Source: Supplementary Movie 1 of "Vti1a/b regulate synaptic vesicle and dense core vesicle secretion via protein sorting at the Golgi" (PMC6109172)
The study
The authors culture hippocampal neurons from mouse embryos lacking two related SNARE proteins, Vti1a and Vti1b, and test what these proteins do in regulated secretion from synaptic vesicles and dense-core vesicles.

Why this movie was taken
It is part of the live imaging of synaptic vesicle fusion in single neurons about 14 days in culture. Four stacked panels, top to bottom: DHZ (double heterozygote, the control), DKO (double knock-out), DKO + vti1a and DKO + vti1b (knock-out neurons re-expressing one protein). All express Synaptophysin-pHluorin (SypHy), a synaptic vesicle reporter that is quenched inside acidic vesicles and fluoresces when its surroundings become less acidic. Colours code intensity. Neurons receive electrical field stimulation (100 action potentials at 40 Hz); at the end, NH4+ is washed over them to neutralise vesicle pH and reveal the labelled pool. Stimulus times are not marked on the two frames seen. The clock runs from 00:00 to 01:14, probably min:s. Scale bar 2 µm.

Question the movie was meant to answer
Does synaptic vesicle fusion during stimulation differ among the four groups, at which spots, and by how much relative to the labelled pool?

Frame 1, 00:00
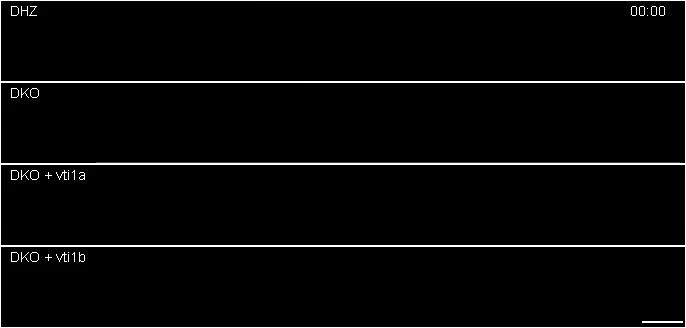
These neurites belong to hippocampal neurons whose boutons store transmitter in synaptic vesicles. The vesicle V-ATPase keeps the lumen near pH 5.5, and SypHy carries its pHluorin on that luminal side, where protons quench it. When action potentials open presynaptic calcium channels, synaptobrevin, syntaxin-1 and SNAP-25 drive vesicle fusion. The lumen then meets neutral medium and SypHy brightens, until endocytosis and reacidification quench it again.

Vti1a and Vti1b are not the core SNAREs of this fusion step. In other work they act mainly in traffic between endosomes and the trans-Golgi network, with Vti1a also reported on some synaptic vesicles. Their loss could therefore reduce release indirectly, by impairing the supply of vesicles or their cargo. The train tests how much of the pool fuses, NH4+ will show how much labelled pool exists, and the two rescues ask whether either protein suffices.

At present all four groups show no detectable SypHy signal, as expected if the reporter sits in acidic vesicles and little is stranded on the surface. A dark panel cannot separate a full, resting pool from a small one, and baseline subtraction or display scaling could hide weak surface signal, so the genotypes cannot yet be ranked.

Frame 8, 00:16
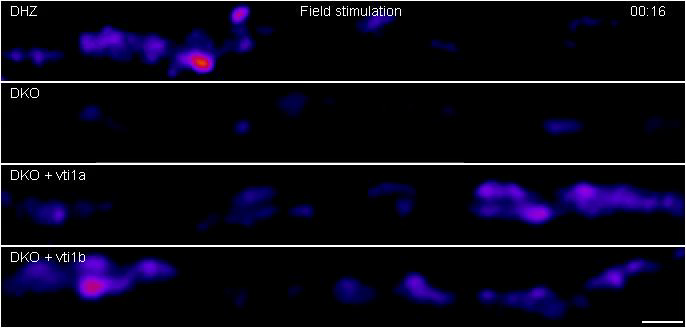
The stimulated boutons are now fusing synaptic vesicles. All four groups were still dark at 00:12, yet by 00:16, with field stimulation marked, SypHy lights up along the neurites. This fits a 2.5 s train, with each action potential admitting calcium and fusion outpacing the slower endocytosis and reacidification. The micrometre-sized spots are probably single boutons; the longer patches may be neighbouring boutons or SypHy spreading along the axon membrane. Brightness varies greatly even within one control neurite, as expected if boutons differ in vesicle number and release probability.

DKO neurons respond only at a few faint spots, so the core fusion machinery still works without either Vti1 protein, but much less SypHy reaches the surface. Re-expressing either vti1a or vti1b gives widespread, stronger responses, suggesting that the two overlap in function. The DKO deficit could reflect fewer vesicles, less SypHy per vesicle, or less release of a normal pool; NH4+ should help separate pool size from release. Each panel is only one example.

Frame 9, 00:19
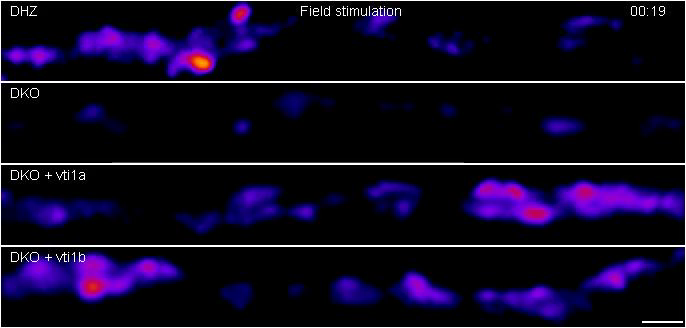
Boutons in all four groups show more surface SypHy, because fusion during the train outran endocytosis and reacidification. The spots already responding at 00:16 brighten in place, so the same release sites account for most of the gain. Each neurite's signal roughly doubles between 00:16 and 00:19. A 2.5 s train should be ending about now if it began just before 00:16; the same steady climb in every group could be continuing fusion, or a shorter burst spread over several frames by averaging. Newly visible faint spots may be low-release boutons whose signal has only now crossed the display threshold. The broader patches could reflect SypHy diffusing along the axon, or simply dim edges becoming visible.

DKO boutons gain little in absolute terms, yet in proportion they about double, as the control and both rescues do. The DKO defect therefore looks like less SypHy exposed, not slower release, although averaging would hide a short delay. It still does not separate weaker release from fewer vesicles or less SypHy per vesicle.

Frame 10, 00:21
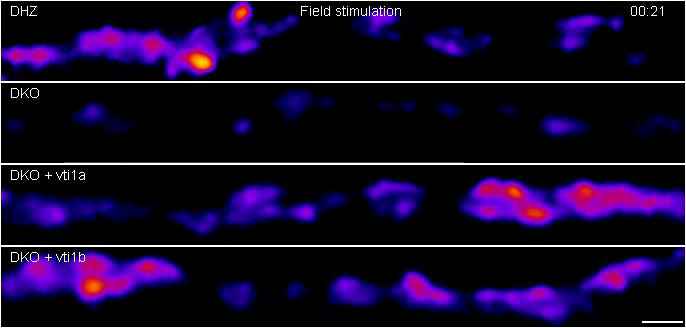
Boutons in the control and both rescues carry still more surface SypHy, again at the sites that were already active. The control's brightest boutons rise further and its weaker ones catch up visibly. In the vti1a and vti1b rescues, the strongest boutons now reach about the level of the control's second-brightest bouton, but remain below its brightest. Because neighbouring sites release so differently, this matches the groups only roughly. The bright peaks stay in place, so the gain comes mainly from vesicles fusing at the same sites.

The signal has climbed by nearly equal steps in each group since the response began, over longer than a 2.5 s train. Averaging of successive frames would spread a brief release in just this way. Asynchronous fusion driven by residual calcium, a longer train or an inexact clock remain possible, but this rise is not evidence for any one of them.

DKO boutons gain only a little in absolute terms, with a few faint sites crossing the display threshold, but the step is in proportion similar to the other groups. The extra time has not closed their gap, which further weakens a simple delay but still leaves pool size and release unresolved.

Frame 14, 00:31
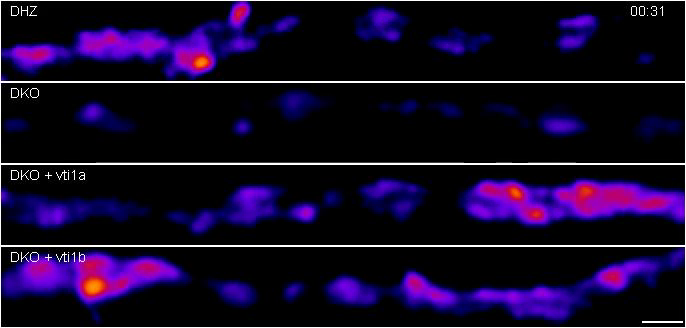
The boutons have passed from net release to slow retrieval. Between 00:21 and 00:24 surface SypHy still rises slightly in every group, including at the control's strongest bouton; the control and both rescues peak at 00:24 and the DKO about two seconds later. With the stimulation label gone, that control bouton and its neighbours then fade in place. Calcium channels have probably closed and residual calcium been cleared, so fusion falls off while endocytosis reclaims SypHy and the V-ATPase reacidifies the new vesicles. About three quarters of the control's signal remains at 00:31, as expected if retrieval takes tens of seconds after such a train. Diffusion of SypHy out of the bouton, or some bleaching, could add to the loss.

The rescues fade less evenly: several vti1a and vti1b boutons dim slightly, but the brightest vti1b site stays near its peak. That may mean slower retrieval there or ordinary variation between boutons, and one neurite per group cannot tell.

DKO boutons stay faint, with only the small rise that the other groups share and no late catch-up, which argues further against delayed release. Their signal is too small to judge retrieval site by site, and pool size remains open until NH4+.

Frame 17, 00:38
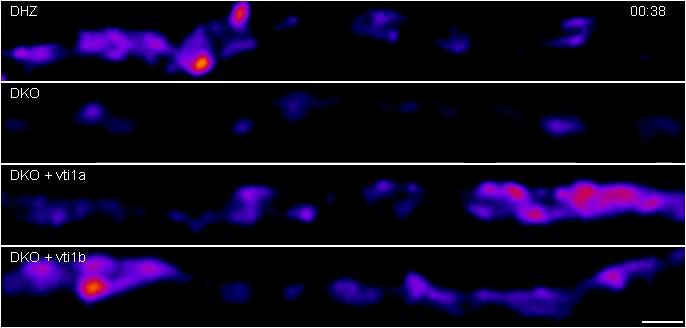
Boutons in all four groups are still retrieving SypHy and requenching it, with no new release visible. The signal falls gradually from 00:31 to 00:38, and the vti1a and vti1b boutons now fade clearly. The brightest vti1b site has begun to dim too, so its earlier hold was probably a delay rather than failed retrieval. Broad patches shrink into separate peaks, and the axon between boutons dims as well. If SypHy were mainly spreading sideways, those stretches should gain signal, so endocytosis with reacidification fits better, although the display threshold exaggerates the shrinkage.

Two control boutons stay near their level while their neighbours fade, which uniform bleaching would not produce. They may have a larger load to retrieve, slower endocytosis or some continuing fusion.

In the DKO, the weakest sites sink toward the threshold and the stronger ones dim only slightly. Retrieval therefore probably still works without Vti1a and Vti1b, but this signal is too small to give a rate.

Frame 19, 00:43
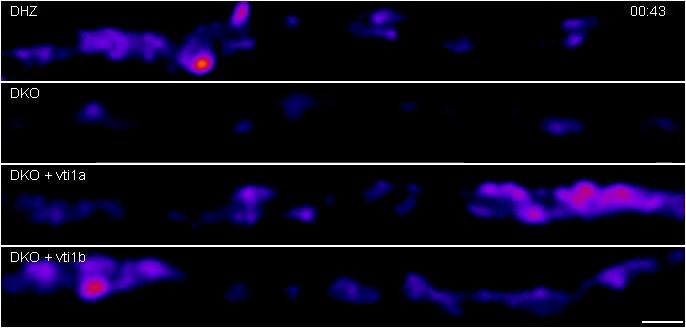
Retrieval is still the dominant process: boutons in all four groups keep taking SypHy off the surface and requenching it, and no site shows clear new release. Signal along each neurite has now fallen to roughly half its peak or a little less, 15–17 s after the maximum in control, DKO and both rescues alike. Either step could set this pace: in other hippocampal work endocytosis takes 4–90 s, while estimates for reacidification run from 4–5 s to 9–23 s (PMC4117485).

The two control boutons that had held their level now both dim between 00:38 and 00:43, one by about a quarter and the brightest by about a tenth. For the first the hold was only a delay; the brightest may carry a larger surface load or retrieve it more slowly. The strongest vti1b bouton falls clearly, and the vti1a cluster fades more gently, but these differences are no larger than those between neighbouring control boutons.

DKO boutons lose signal on the same time scale, the weakest dropping to the display threshold. This supports working retrieval and acidification without Vti1a or Vti1b, although bleaching and the threshold could both hasten the fall. The small DKO response still awaits the NH4+ pool measurement.

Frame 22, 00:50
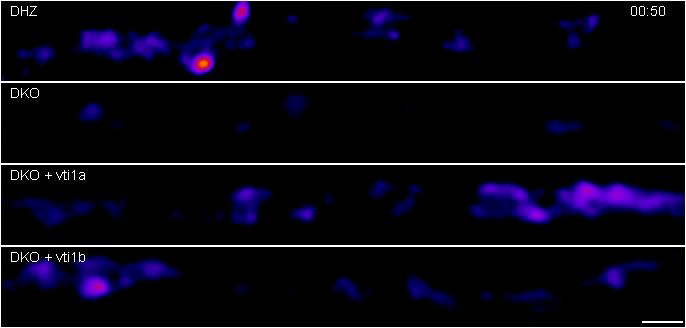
Boutons in all four groups are still clearing SypHy by endocytosis and reacidification, seven seconds further on and with no sign of stopping. The strongest vti1b bouton and its neighbours dim at each step, the vti1a cluster fades more gently, and the thin vti1b axon stretch breaks into separate faint pieces. DKO sites fade too, and one drops out of view, so recovery probably does not require either Vti1 protein.

The control's brightest bouton is the exception. After dimming slightly until 00:45–00:48 it regains about a tenth by 00:50, while the membrane around it goes on dimming. Slow retrieval or poor reacidification could hold a signal but would not raise it, so continued fusion, SypHy gathering from nearby membrane, or a small focus change is more likely for the gain.

Two weak control sites farther along the neurite also gain slightly. This could be spontaneous fusion or SypHy-bearing membrane moving between boutons, but the same small focus shift would explain both.

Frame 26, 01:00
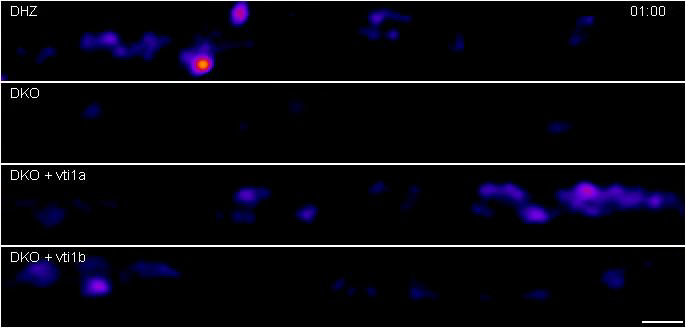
Boutons and the axon between them are still retrieving and requenching SypHy about 45 s after the response began, and NH4+ has not visibly arrived. The vti1b neurite clears most evenly: its distal bouton dims at each step while the thin stretch beside it almost disappears. DKO sites sink further, two nearly to the display threshold, so SypHy is still being cleared without either Vti1 protein, though bleaching could contribute.

Within the vti1a cluster, boutons behave independently. The brightest peak holds while its neighbour fades. A small distal peak stands out from about 00:55, mainly because the membrane beside it keeps fading while its own signal stays almost level. It is more likely a bouton that retrieves slowly than a site of new release.

The control's brightest bouton gains a little more by 00:57 and then stays level, about a fifth above its low at 00:45, so persistent signal in surviving boutons is not peculiar to the rescues. Its continued rise favours some fusion or gathering of SypHy over slow retrieval alone, unless focus drifted. The two weak control sites that gained earlier have faded again, so that gain was brief or a focus effect.

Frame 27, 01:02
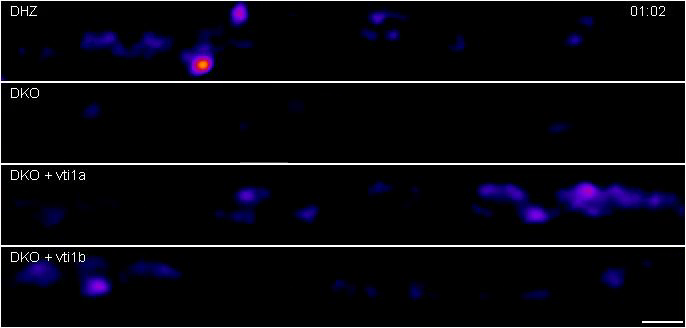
Boutons in all four groups are still slowly retrieving and requenching SypHy, and little changes in these two seconds. The control's chain of weaker boutons dims, and so does the second-brightest control bouton, while the brightest again holds. The vti1a and vti1b boutons and the few DKO sites are level or slightly fainter. One weak distal control site sharpens a little, but that is no larger than the earlier flicker.

NH4+ has still not visibly reached the vesicles: it should brighten boutons together, including silent ones, and none does so here. These frames are therefore close to the baseline for the pool test. Control and rescue boutons still carry unquenched SypHy, so the coming rise will report only the SypHy that is still acidic, and total pool must be read from the final level. DKO boutons start near the display threshold, so almost all their labelled pool, whatever its size, is still hidden.

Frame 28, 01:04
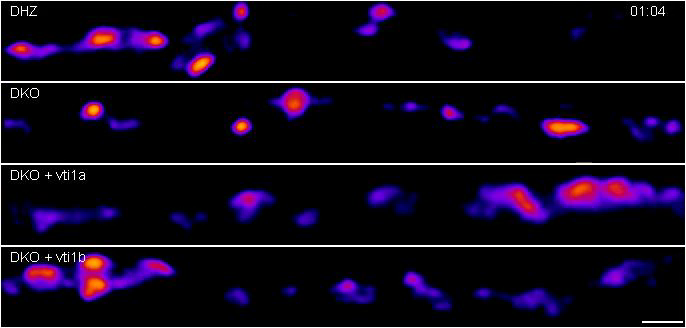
NH4+ has almost certainly reached the neurons. As a base it enters acidic vesicles as NH3 and neutralises the lumen, so SypHy is unquenched without fusing. All four groups brighten together within two seconds, well after stimulation, and silent sites light up too.

In proportion to its earlier signal the DKO changes most. Its few faint sites rise to peaks near those of the strongest control boutons, well above anything they reached during stimulation, and several unseen sites appear. DKO boutons therefore hold substantial acidic, labelled membrane, which weakens the idea that an almost empty pool explains their small response and favours release of a smaller fraction. NH4+ also reveals SypHy in acidic endosomes, so some of this store may not be release-competent. DKO sites still look sparser than the vti1a and vti1b clusters, so a smaller total pool is not excluded.

The control's brightest bouton has gained little so far. Its SypHy may already be largely unquenched, or the rise may simply be incomplete there. Several shapes change, and control and vti1a structures shift by about 0.1 µm, so a small movement or focus shift with the perfusion may affect site-by-site ratios.

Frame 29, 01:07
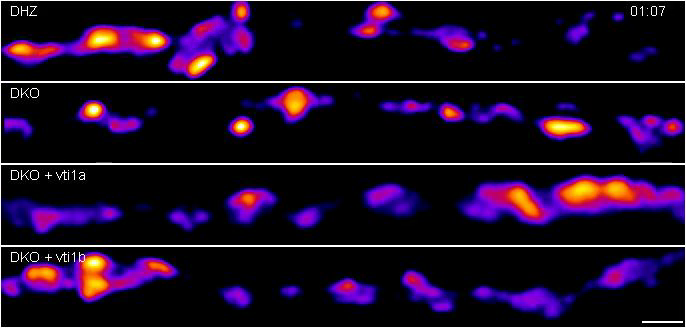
NH4+ is still neutralising acidic vesicles, so boutons in all four groups go on unquenching SypHy without needing fusion. Both strong and weak sites rise in place, which makes a focus shift a poorer explanation. The rise has not visibly levelled off, so the total pool cannot be read yet.

The strongest DKO boutons now match the brightest control sites and approach the top of the display scale, while weaker DKO neighbours also fill in. Individual DKO boutons can therefore hold as much labelled membrane as control ones, which further favours release of a smaller fraction, although some of this SypHy may be in endosomes. The brightest DKO sites are separated by dimmer or dark axon, so a smaller pool per neurite is still possible.

All the strong control boutons brighten clearly, including the brightest. That bouton therefore also kept a large acidic store behind its lingering signal. Small spots emerging between boutons are probably vesicle clusters or endosomes along the axon.

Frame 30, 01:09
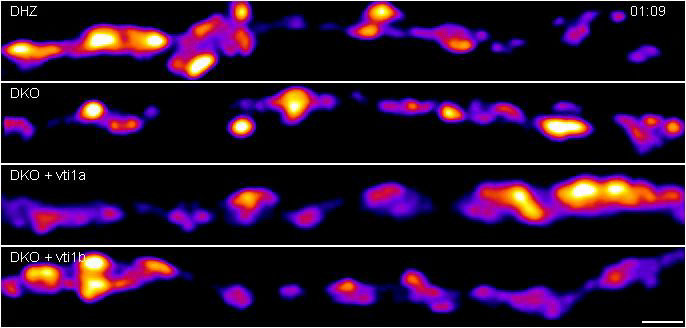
Vesicles in all four groups are still losing their proton gradient, and SypHy keeps unquenching with no plateau visible yet. NH3 should cross a vesicle membrane in well under a second, so a rise spread over five to seven seconds probably reflects NH4+ building up in the bath rather than slow vesicles. Averaging of successive frames could also stretch it, since the stimulation response climbed in similarly even steps. Sites brighten in place, including the weak boutons that barely responded to stimulation.

In the DKO, the strongest boutons reach the top of the display scale, their intermediate neighbours rise clearly, and faint sites appear in axon that was dark. Acidic, SypHy-bearing membrane is therefore spread along much of this neurite, not confined to a few isolated boutons. Averaged along it, the displayed signal is now about three quarters of the control's, whereas the stimulated response was well under a fifth. This further favours a low released fraction over an empty pool, although some of that membrane may be endosomal.

The vti1a and vti1b clusters rise as well. With the brightest sites in every group at or near the display ceiling, their pools can no longer be ranked by eye.

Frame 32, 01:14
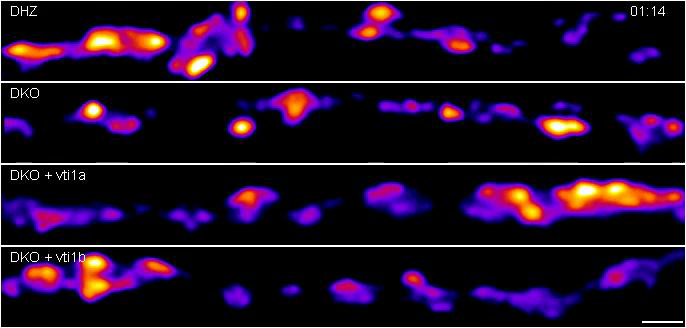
Vesicles in all four groups have passed their NH4+ peak, and SypHy is being partly requenched. Strong and weak boutons, and the thin axon between them, dim together in place at 01:12 and again by 01:14, losing about a fifth to a third of the signal along each neurite. Most likely NH4+ is leaving the bath: NH3 then escapes, protons stay behind, and the V-ATPase helps restore the gradient. Bleaching of the newly unquenched SypHy could contribute. Because the fall is shared, it probably reflects the bath or imaging rather than a Vti1 effect.

The level at 01:09 was therefore at or near the maximum, and is the best available pool estimate, though a short pulse may not have neutralised every vesicle.

DKO boutons remain bright at sites that barely responded to stimulation, so in this neurite release was small relative to the labelled store. Since core fusion still works, Vti1 loss may leave release sites or vesicles poorly equipped, probably through faulty sorting: reviewed work reports less SNAP-25 and Munc13-1 in Vti1a/b double knock-out neurons (PMC9197314). NH4+ cannot count vesicles or exclude endosomes, and these are single examples.

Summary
Boutons store transmitter in acidic synaptic vesicles, which quench luminal SypHy. Fusion exposes SypHy to neutral medium; endocytosis and reacidification quench it again. Boutons in all four groups were dark until 00:14. With stimulation marked by 00:16, control boutons and both rescues fused vesicles widely and brightened in place to about 00:24, while DKO boutons responded at few, faint sites but with almost the same time course. A 100-pulse train lasts only 2.5 s; the even climb in every group, repeated when NH4+ arrived, suggests that frame averaging stretched the response, although asynchronous fusion or a longer train is possible.

From then until about 01:02, boutons slowly lost surface SypHy, most likely because endocytosis and reacidification outpaced fusion, although some held their signal. Each neurite's signal halved in 15–17 s, the DKO included, so retrieval probably needs neither Vti1 protein. By 01:04, NH4+ was neutralising acidic compartments. SypHy brightened in all groups, proportionally most in the DKO, peaked near 01:09 and fell by a fifth to a third by 01:14. DKO boutons therefore held labelled acidic membrane that the stimulus had largely failed to release.

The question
The movie answers this partly. At 00:24, fusion is widespread in the control and both rescues but faint and sparse in the DKO, so either Vti1 protein restores release in these examples. The main DKO sites that barely responded are the same ones that reach control-like NH4+ levels at 01:09. Along each neurite, displayed peak response is about a tenth of the NH4+ signal in the DKO, half in the control, and three fifths to three quarters in the vti1a and vti1b rescues. The DKO released fraction is therefore clearly small; that of control and rescue sites is larger but variable.

A display that hides weak signal and saturates strong signal prevents exact ratios, and ranking the two rescues is not possible. NH4+ also reveals SypHy in endosomes, so a smaller releasable pool remains possible. One neurite per group cannot establish the average effect.

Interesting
First, neighbouring boutons release very different fractions, even in the control: a pair midway along its neurite responds weakly at 00:21 but brightly to NH4+, while some vti1b sites look similar in both. Release competence may be set bouton by bouton. I am moderately sure; a distal control site looks dimmer under NH4+ than at 00:21, so focus or incomplete neutralisation matters. Calcium imaging with SypHy, repeated on the same boutons, would test it.

Second, the control's brightest bouton falls to about three fifths of its peak by 00:45, then regains about a fifth by 00:57 while its neighbours fade. Slow retrieval alone would not produce a gain, so it may keep fusing vesicles or gather SypHy, unless focus shifted. Confidence in a specific cause is low. Brief acid washes would separate surface from internal SypHy, and bafilomycin would reveal continuing fusion.

Third, the large DKO store that resists release may be vesicles facing too little fusion machinery, missorted vesicles, or endosomes. Reviewed work favours the first: Vti1a/b-deficient neurons have less SNAP-25 and Munc13-1 (PMC9197314), while vesicle numbers per synapse look similar by electron microscopy (PMC13106906). The store is clear in this movie; its identity is not. Correlative electron microscopy with staining for release and endosomal markers could distinguish these, and hypertonic sucrose would measure primed vesicles.

